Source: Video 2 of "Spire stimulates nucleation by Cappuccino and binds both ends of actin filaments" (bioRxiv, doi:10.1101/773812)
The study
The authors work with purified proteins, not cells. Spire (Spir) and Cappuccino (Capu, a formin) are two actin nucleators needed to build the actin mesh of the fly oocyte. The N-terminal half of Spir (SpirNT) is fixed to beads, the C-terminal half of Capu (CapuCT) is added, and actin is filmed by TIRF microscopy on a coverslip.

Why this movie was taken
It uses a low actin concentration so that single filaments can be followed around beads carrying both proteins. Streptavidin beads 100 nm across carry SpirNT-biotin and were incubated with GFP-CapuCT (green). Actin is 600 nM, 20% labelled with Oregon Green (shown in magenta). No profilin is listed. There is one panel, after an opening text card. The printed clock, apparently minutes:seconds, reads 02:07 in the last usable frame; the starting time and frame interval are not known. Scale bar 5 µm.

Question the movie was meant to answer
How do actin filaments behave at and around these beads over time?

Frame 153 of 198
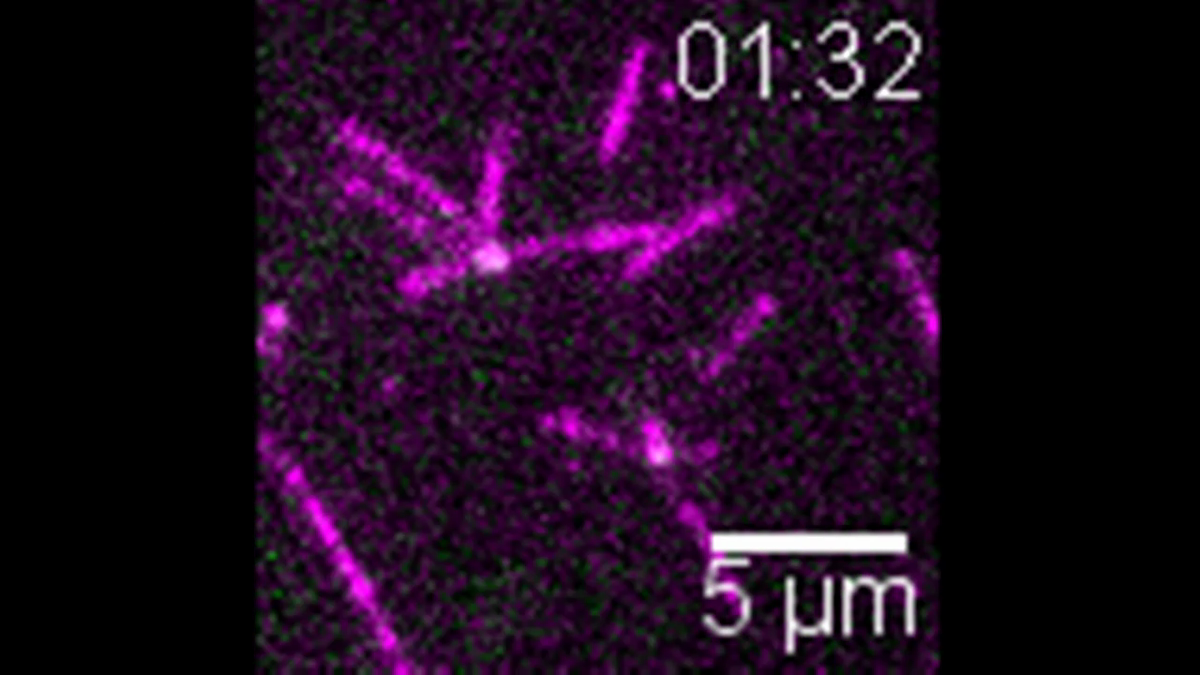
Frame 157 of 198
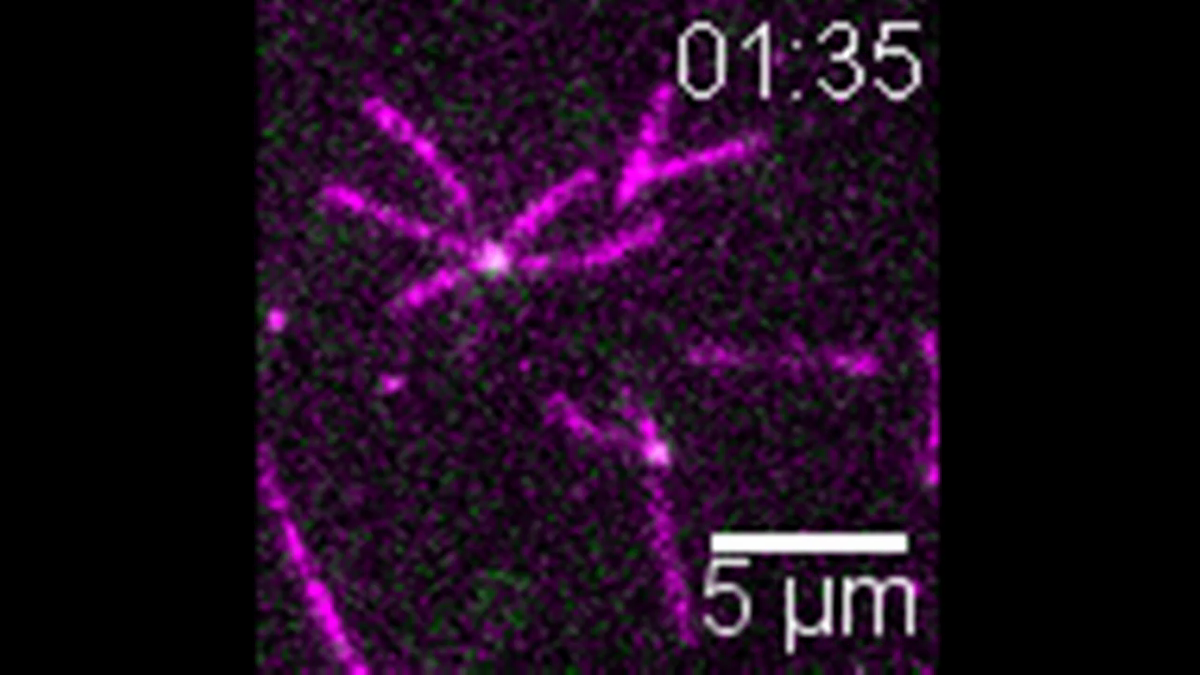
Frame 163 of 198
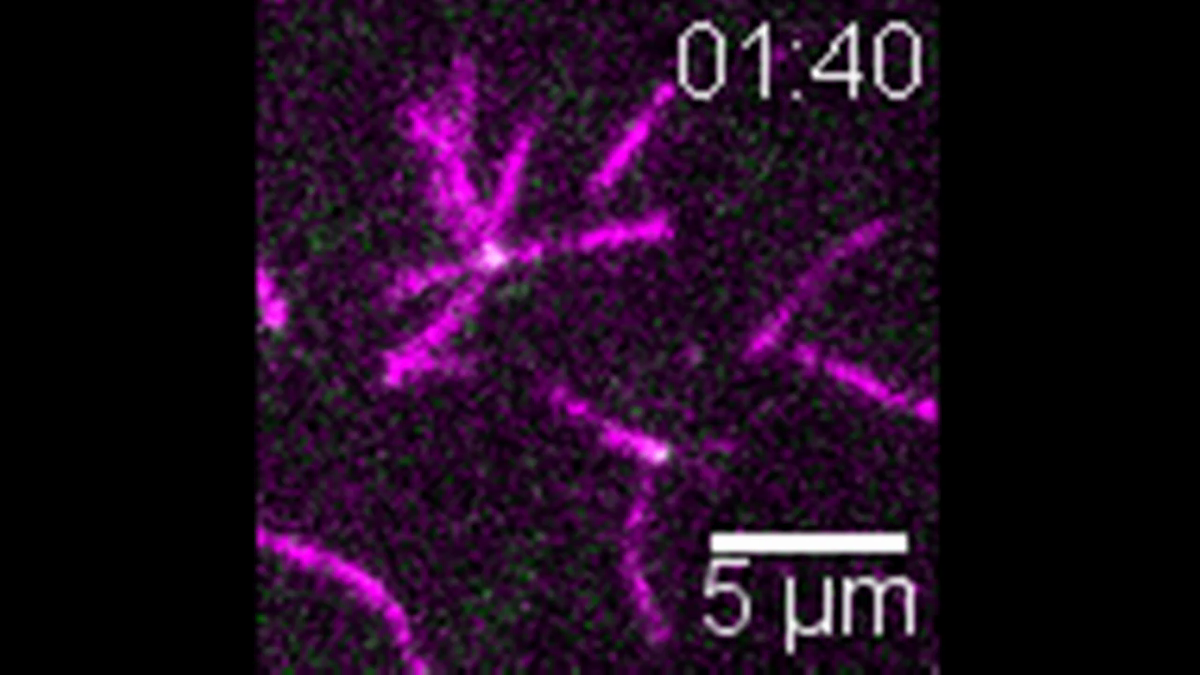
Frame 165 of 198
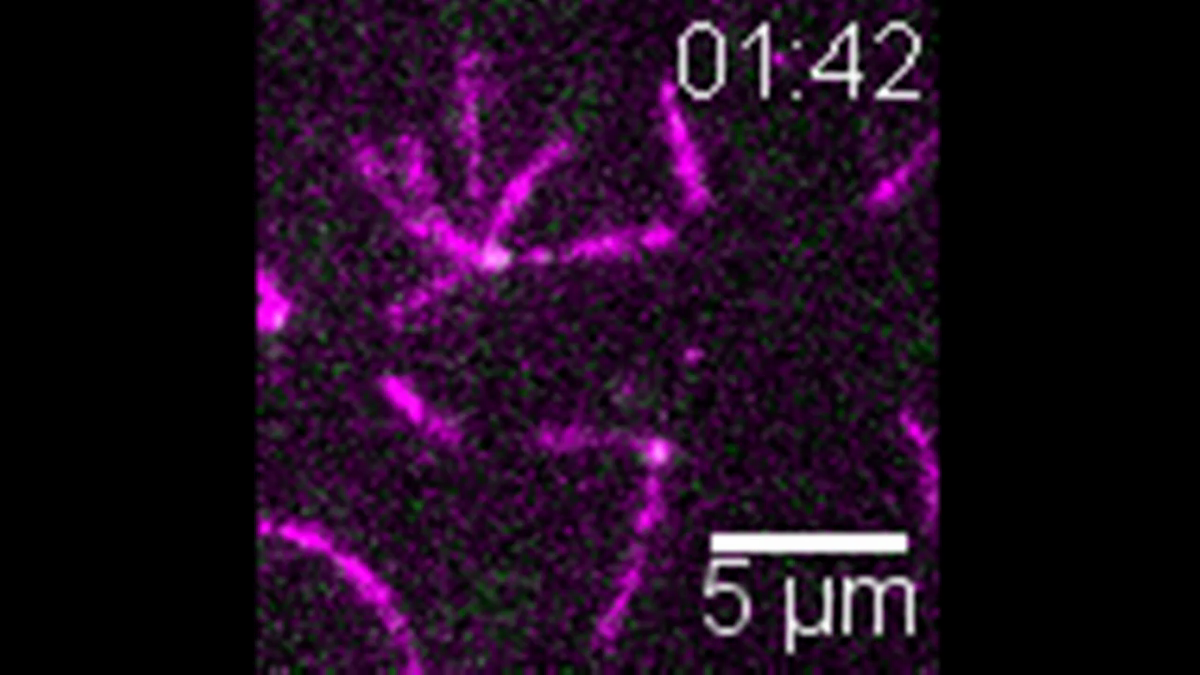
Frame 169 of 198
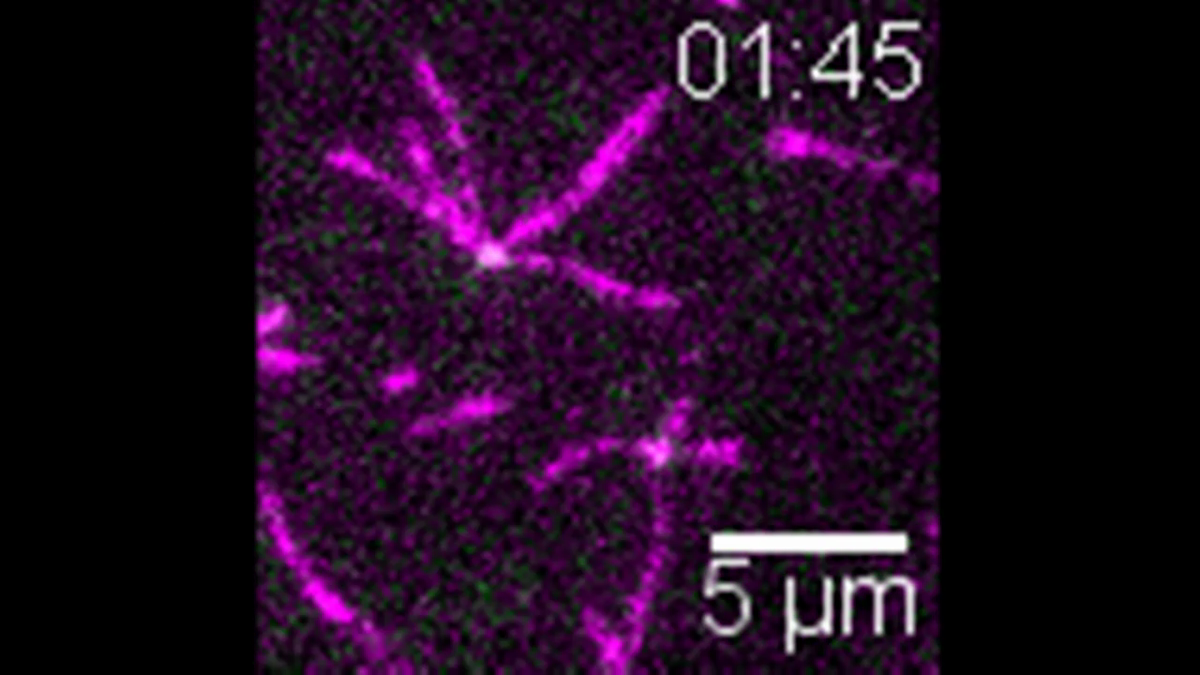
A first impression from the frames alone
A second stationary speck repeatedly sits at a filament end or corner and may explain the apparent tip joins. Frames: a faint speck is visible here at 00:39, 01:06, 01:20 and 01:34 to 01:35. The 7 µm strand at 01:29 passes through it; the lower-left arm appears to end on it at 01:39 to 01:40; the short rod at 01:42 begins there; two filaments meet in a V there at 02:02; and the sharp kink at 02:07 lies on it. Inference: a filament may be tethered at this speck and touch the upper bead's arm when the arm swings over. That would explain the 02:05 to 02:07 'continuation' without annealing. It also means 'free filament' and 'arm length' readings on this side may be mixed with a second anchor. Chance crossings remain possible because the area becomes crowded.

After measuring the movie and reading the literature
A faint third anchor pins an actin filament
A dim, fixed dot that the movie's legend does not mention appears to hold one actin filament for the last 20 seconds or so, so an apparent joining of two filament tips may simply be two filaments meeting there; in one of five companion movies opened, a similar dot pins a filament tip, and the pinned stretch then shows no lengthening.

The decisive tests cannot be run on this file: there is no separate bead or Spir label, no polarity mark, and the final kink appears in only two unique images. The test the first reader proposed, filament-end density at the speck, did not support the claim in the last 13 images (1/13) and was contaminated earlier.

What can be seen still favours an anchor. After removing duplicates and drift, the speck is a real fixed object 4.3 µm from the upper bead, about seventeen standard deviations above empty spots in the actin channel. In 53 early images no strand leaves it. From about 01:34 a short stub appears, although one earlier image was also bright. In all 13 images from 01:47 a strand points out of the speck, against at most 10 at 550 nearby positions. This is one event, the window was chosen after looking, gaps up to 0.4 µm pass the test, and a version that ignores the speck's own light is matched by 2.2% of positions, the top ones beside the upper bead. The strand changes direction irregularly about the speck and lies at or near it before the bright arm arrives at 02:05; the kink then lies on the speck in both remaining images. Two filaments meeting at an anchor is the simpler account; annealing is not excluded. Of five contacts the first reader named, three hold.

Video 3 supplies one cleaner case among five movies opened. A speck with clear green signal sits 3.7 µm from the bead. An arm reaches it at about 01:00 and its tip stays there in 36 of 36 images. The stretch between bead and speck shows no lengthening for about a minute. The tracing favours straight lines, and my positive control on the other arm rests on only four late readings, but Fig. 2B shows a filament of this bead continuing to grow. Capture and capping is the likely cause, and polarity is inferred from the paper.

The kind of event is already published in the source: neighbouring Spire beads capture filament ends and stop growth (Figs 3A and 4, Videos 8 and 9). What remains new is one unmarked instance each in Videos 2 and 3. The Video 2 speck's identity is untested; its green signal is marginal and a sticky spot on glass is a live rival. The practical point is small: on this side of Video 2, arm lengths and 'free' filaments may be affected by a third anchor.

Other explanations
(a) Chance crossings: unlikely for f171-195 as a whole (0/550 nearby positions, a check, with the limits given), possible for 01:29 and partly for 01:39-01:40. About 0.1.
(b) End-to-end annealing at 02:05-02:07: disfavoured because the dim strand was already near the speck and the joint bends sharply there. About 0.2; two images cannot exclude it. A short-lived overlap without contact: about 0.1.
(c) Sticky spot on the glass or actin aggregate without Spir: about 0.3. Fig. S1F says KIND/CapuCT beads bind no filaments, which speaks to beads, not to glass. A dot about 3 µm away, (99,514), scores 10/13 in f171-195, but the same strand lies over it, so it is not independent.
(d) Side-binding instead of end-binding: open. A stub extends beyond the speck in f173-183, so either one filament is held near its end or two share the anchor.
(e) Image artefact: rejected; the speck drifts with the beads and duplicates were removed.

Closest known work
Nearest, opened: the source preprint 10.1101/773812. Same proteins and the same capture by a neighbouring bead. Left as new: only that one unmarked instance is visible in Video 2, without profilin at a dim speck, and one in Video 3.
PMC3934834, Montaville 2014 (opened at selected terms): Nt-Spire in solution caps barbed ends of filaments on anchored seeds. Same end-binding activity; no bead-to-bead tethering in the passage returned.
Abstract openings only: PMC4375888, side-binding proteins and filament dynamics; PMC3281059, filaments attached to N-WASP WCA beads and nanofibers.

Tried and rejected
Skeleton end-density map: the proposed test. It did not support the claim in f171-195 (1/13) and was contaminated by the speck in the empty epoch (15/53 ends, 26/53 touches). Replaced by a radial-strand test, with its own bias from the speck's central signal. Test without central signal: 12/12, but matched by 2.2% of positions. Green as proof of a bead: inconclusive in Video 2, clear in Video 3. In Video 3, 4 of 524 null positions also reach 34/34; the six top-ranked positions lie along the pinned arm itself. Growth of the other Video 3 arm as a positive control: partly failed. The tracer read 3.8, 4.2, 4.2, 4.3 µm at f121-139 but jumped to 8.2 at f115 and gave 2.6-9.1 after f140, following crossings and the scale bar, so growth after capture rests on four readings; Fig. 2B independently shows that a filament of this bead kept growing. Five literature searches found no closer match.

